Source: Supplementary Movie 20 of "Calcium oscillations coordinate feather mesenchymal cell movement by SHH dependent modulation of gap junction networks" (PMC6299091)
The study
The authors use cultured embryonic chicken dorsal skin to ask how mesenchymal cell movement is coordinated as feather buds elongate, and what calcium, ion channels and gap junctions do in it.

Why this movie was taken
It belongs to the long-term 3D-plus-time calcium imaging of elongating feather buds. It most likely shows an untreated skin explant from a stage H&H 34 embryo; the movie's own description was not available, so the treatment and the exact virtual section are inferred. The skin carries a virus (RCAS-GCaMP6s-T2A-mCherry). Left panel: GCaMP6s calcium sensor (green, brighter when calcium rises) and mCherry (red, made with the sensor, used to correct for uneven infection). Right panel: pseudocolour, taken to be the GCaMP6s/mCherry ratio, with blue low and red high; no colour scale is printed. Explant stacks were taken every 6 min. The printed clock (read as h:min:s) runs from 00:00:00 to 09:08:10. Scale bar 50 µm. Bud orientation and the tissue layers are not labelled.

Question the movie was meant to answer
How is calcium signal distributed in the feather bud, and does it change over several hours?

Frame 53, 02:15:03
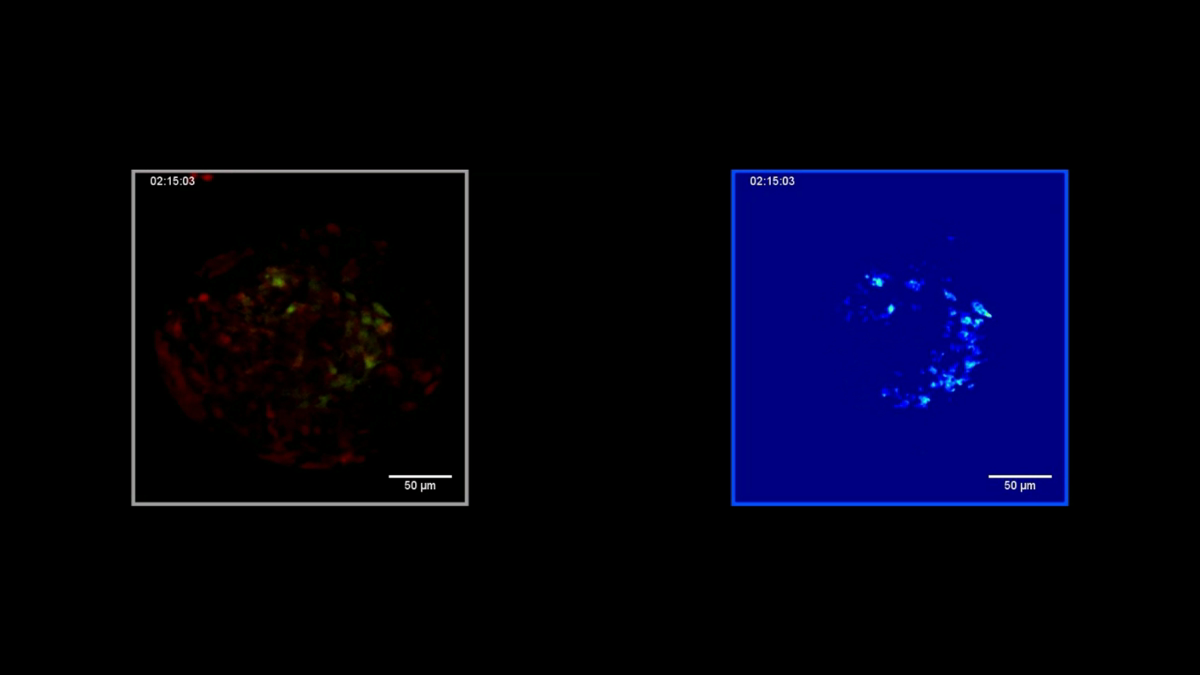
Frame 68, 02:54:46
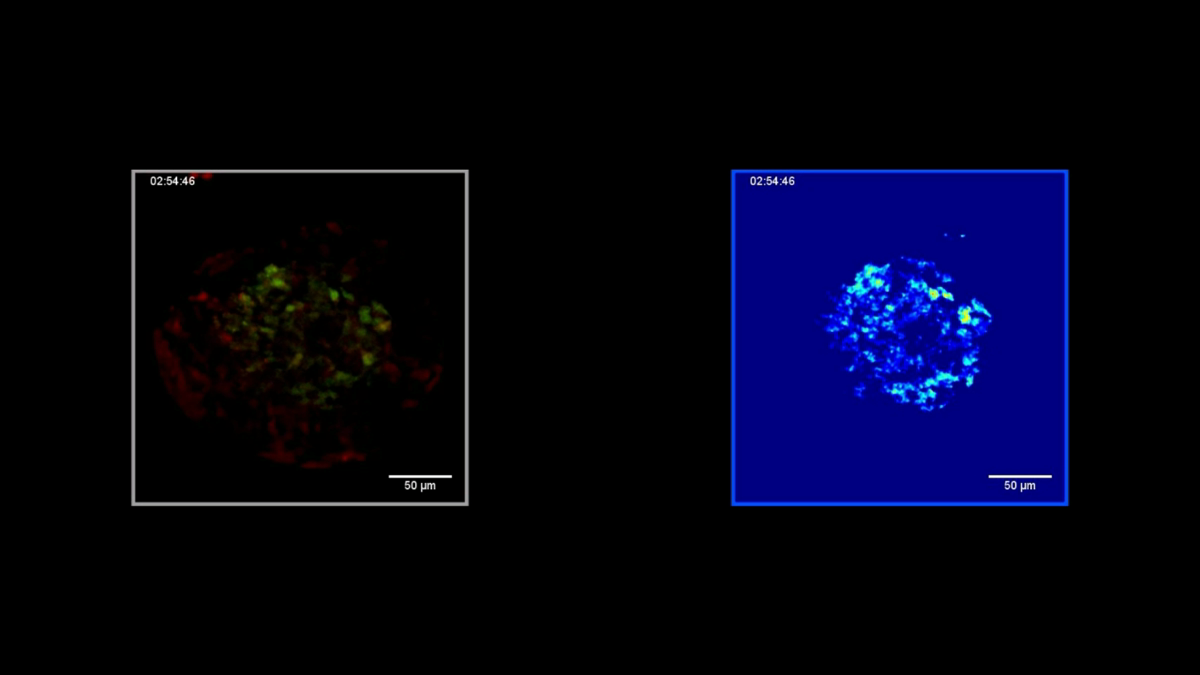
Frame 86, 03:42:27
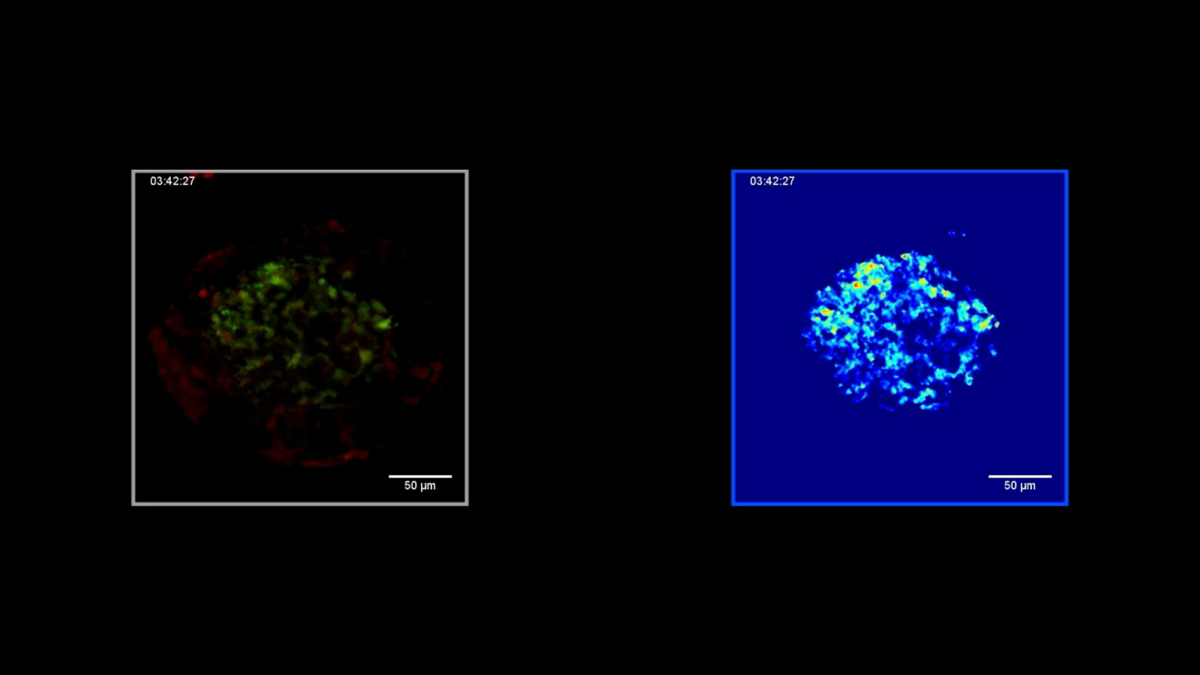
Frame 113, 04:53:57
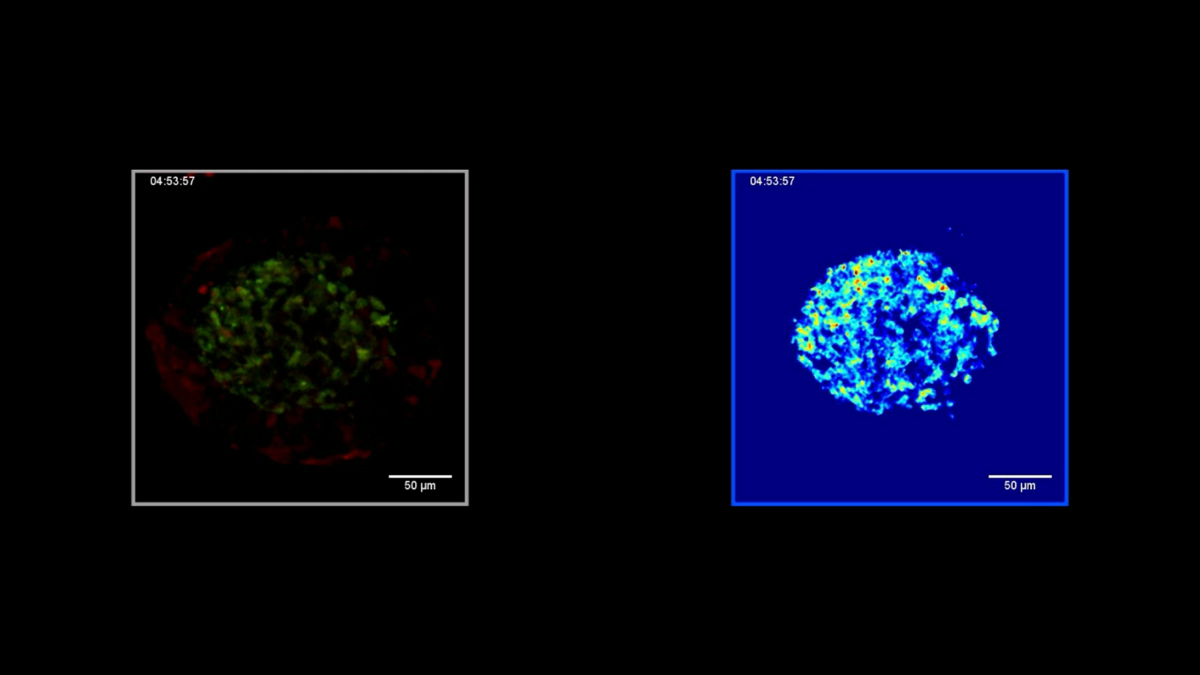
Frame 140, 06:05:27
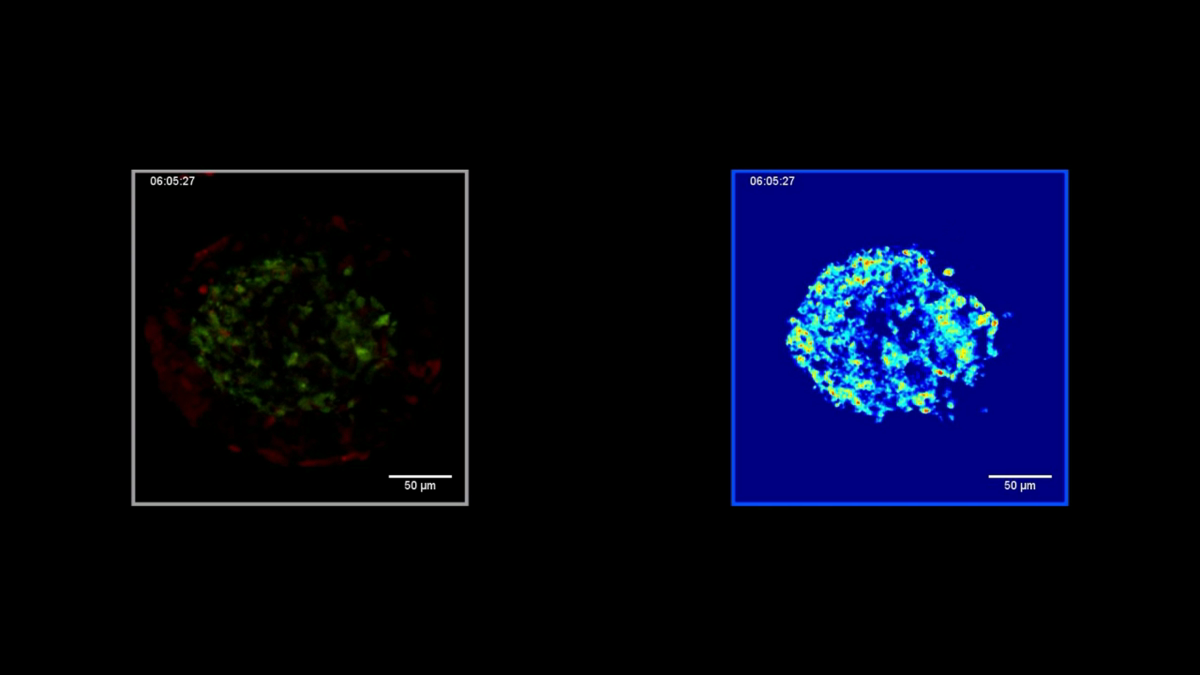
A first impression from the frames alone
Cells that stay active through the lull mark the places that lead the second rise and outlast the rest. When the first shared calcium rise collapses (02:15 to 02:31), activity survives at a few sites: the shoulder cluster, cells between it and the flank active first, and that flank's rim, including an elongated outer cell. The second rise rebuilds around these sites, which reach the highest ratios by 02:47 to 03:18. The shoulder is still one of the last active islands at 09:08, and the outer flank site is the hottest at 07:01. This looks like spatial memory: a small set of cells with stronger calcium entry, weaker clearance or better coupling could act as slow pacemakers. Cell identity over seven hours is inferred from position, and rim sites may simply be where the plane cuts the outer face of the arched sheet.

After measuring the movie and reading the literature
Calcium lull leaves a cap, not pacemakers
In one filmed feather bud, when the first calcium rise fades a thin layer on the outer, rear side stays active and marks where signal is strongest half an hour later, but its sites do not predict, better than chance placement, which places stay active for hours.

The decisive tests, tracking calcium-labelled cells in 3D and removing the survivors, cannot be run on these sections. Everything below concerns one bud and one lull of three distinct images.

A bud's mesenchyme lights up with calcium, goes nearly dark, then lights up for hours. The first reader proposed that the few cells active in the dark interval are slow pacemakers that lead the second rise and outlast the rest.

The lull is real: active area drops about ninefold by 2:22 and recovers. Survivors are where the reader said: the shoulder, two sites beside it and the posterior rim. They mark where signal is strongest at 2:47-2:55: correlation 0.82, above 142 of 142 rotated or reflected maps, and 0.55 after position, mCherry and first-peak level are removed.

The longer claim fails as a rule. The lull map does not predict the second peak, 7:01 or the end (0.00, -0.13, -0.03, all within chance placement). Three of five patches do end above the bud mean, including the shoulder, and 65% of survivor points are active at the end against 52% elsewhere; two of five are off. The shoulder's hot spot has moved about 11 µm. The outer rim did not lead the first episode. Other sites do not switch on in order of distance from survivors more than chance gives.

The side view explains most of the pattern. In Movie 21 (same bud) the active band thins about threefold in the middle and twofold posteriorly, losing proximal layers first and regaining them last. Depth and horizontal position alone explain 92% of lull rank there. A horizontal slice through a domed cap appears as a rim with islands. The mesenchyme also rises about 9-10 µm between first peak and lull, against an 18 µm section, so bright places need not be the same cells; some of the layer change is this motion. Pattern stability is not raised across the lull, although weak signal may lower it. Against a purely positional account, fine-scale carry-over into the next half hour remains (XZ partial 0.74).

The paper already shows much of this. Fig. 5a prints the lull image from this recording, its XZ band and a posterior trace above the anterior one, and the text says oscillations emanate posterior-distally. Nifedipine gives no tissue-wide episode; the one other control is too static to test memory. Islet work in 3D likewise found regional rather than cellular stability.

Verdict: seen, a lull residue and half-hour carry-over, largely set by depth. Lasting pacemakers are not supported; the cause of the residue is untested.

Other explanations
1. Slow pacemaker cells or spatial memory (the reader's reading), about 8%. For: partial 0.55 (XY) and 0.74 (XZ) into the first half hour of the second rise; earlier half-rise at survivors; 3 of 5 patches above the mean at the end. Against: no prediction of the second peak, 7:01 or the end beyond rotations; XZ partials -0.04, -0.23, -0.35; no spread from survivors beyond chance; tissue moves about 9-10 µm through the plane. Cell-level version untested.
2. Static amplitude heterogeneity with the display cut at 0.6, about 10% as sole cause and a likely contributor. For: first peak versus lull rho 0.81; the pseudocolour hides ratios under 0.6. Against: lull keeps predictive power after first-peak level is removed (0.55); loss is ordered by depth.
3. mCherry or ratio artefact, under 5%. Against: position-adjusted partial is 0.70 with mCherry removed; green is visible at these sites; nifedipine shows at most 97 active px. Mean red falls 8.2 to 4.7 over the movie, so late absolute ratios are uncertain.
4. Tissue movement through the plane with no calcium change, under 5% alone but a shown contributor. Against: the XZ band itself thins and dims.

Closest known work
Nearest: PMC6299091 (source, opened): same recording, the lull plotted and pictured, posterior-distal origin stated. Left as new: only the statement that the lull is a proximal-first retraction to a residual cap, and the measured half-hour carry-over, in 1 bud.
PMC11820133 (opened; islet light-sheet): in 3D, highly synchronised cells are regionally but not cellularly stable, and wave leaders at the periphery change identity. Same caution about single planes and position versus identity; different tissue, much faster cycles.
PMC11161087 (opened for calcium passages): feather gap junctions in patterning; passages returned hold no calcium imaging of lulls.
PMC5031557 (abstract only): islet hub cells with pacemaker properties stable for 2-3 h, tested by silencing, the perturbation missing here.
PMC5317010 (abstract only): calcium waves and oscillations in Drosophila discs; different tissue.

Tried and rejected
Whole-panel XZ cross-correlation gave no vertical drift. I rejected it because the unmasked fixed scale bar and panel edges probably lock it to zero; block matching inside the mesenchyme gave 8.6-9.9 µm upward at NCC 0.83-0.87. The top edge of the active band rises about 11 µm in the middle third but only about 6 µm in the posterior third, so agreement is approximate. Repeated frames were collapsed to 70 images. Raw green/red half-rise versus distance to survivor was weak (0.10). Patch peak rank was not used as a persistence score because large patches score high by size. Grid points are spatially correlated, so no p-values are claimed beyond rotations. Movie 18 persistence (0.72-0.92) was judged uninformative because even peak 1 to last is 0.72. Single-cell tracking was not possible from these sections.

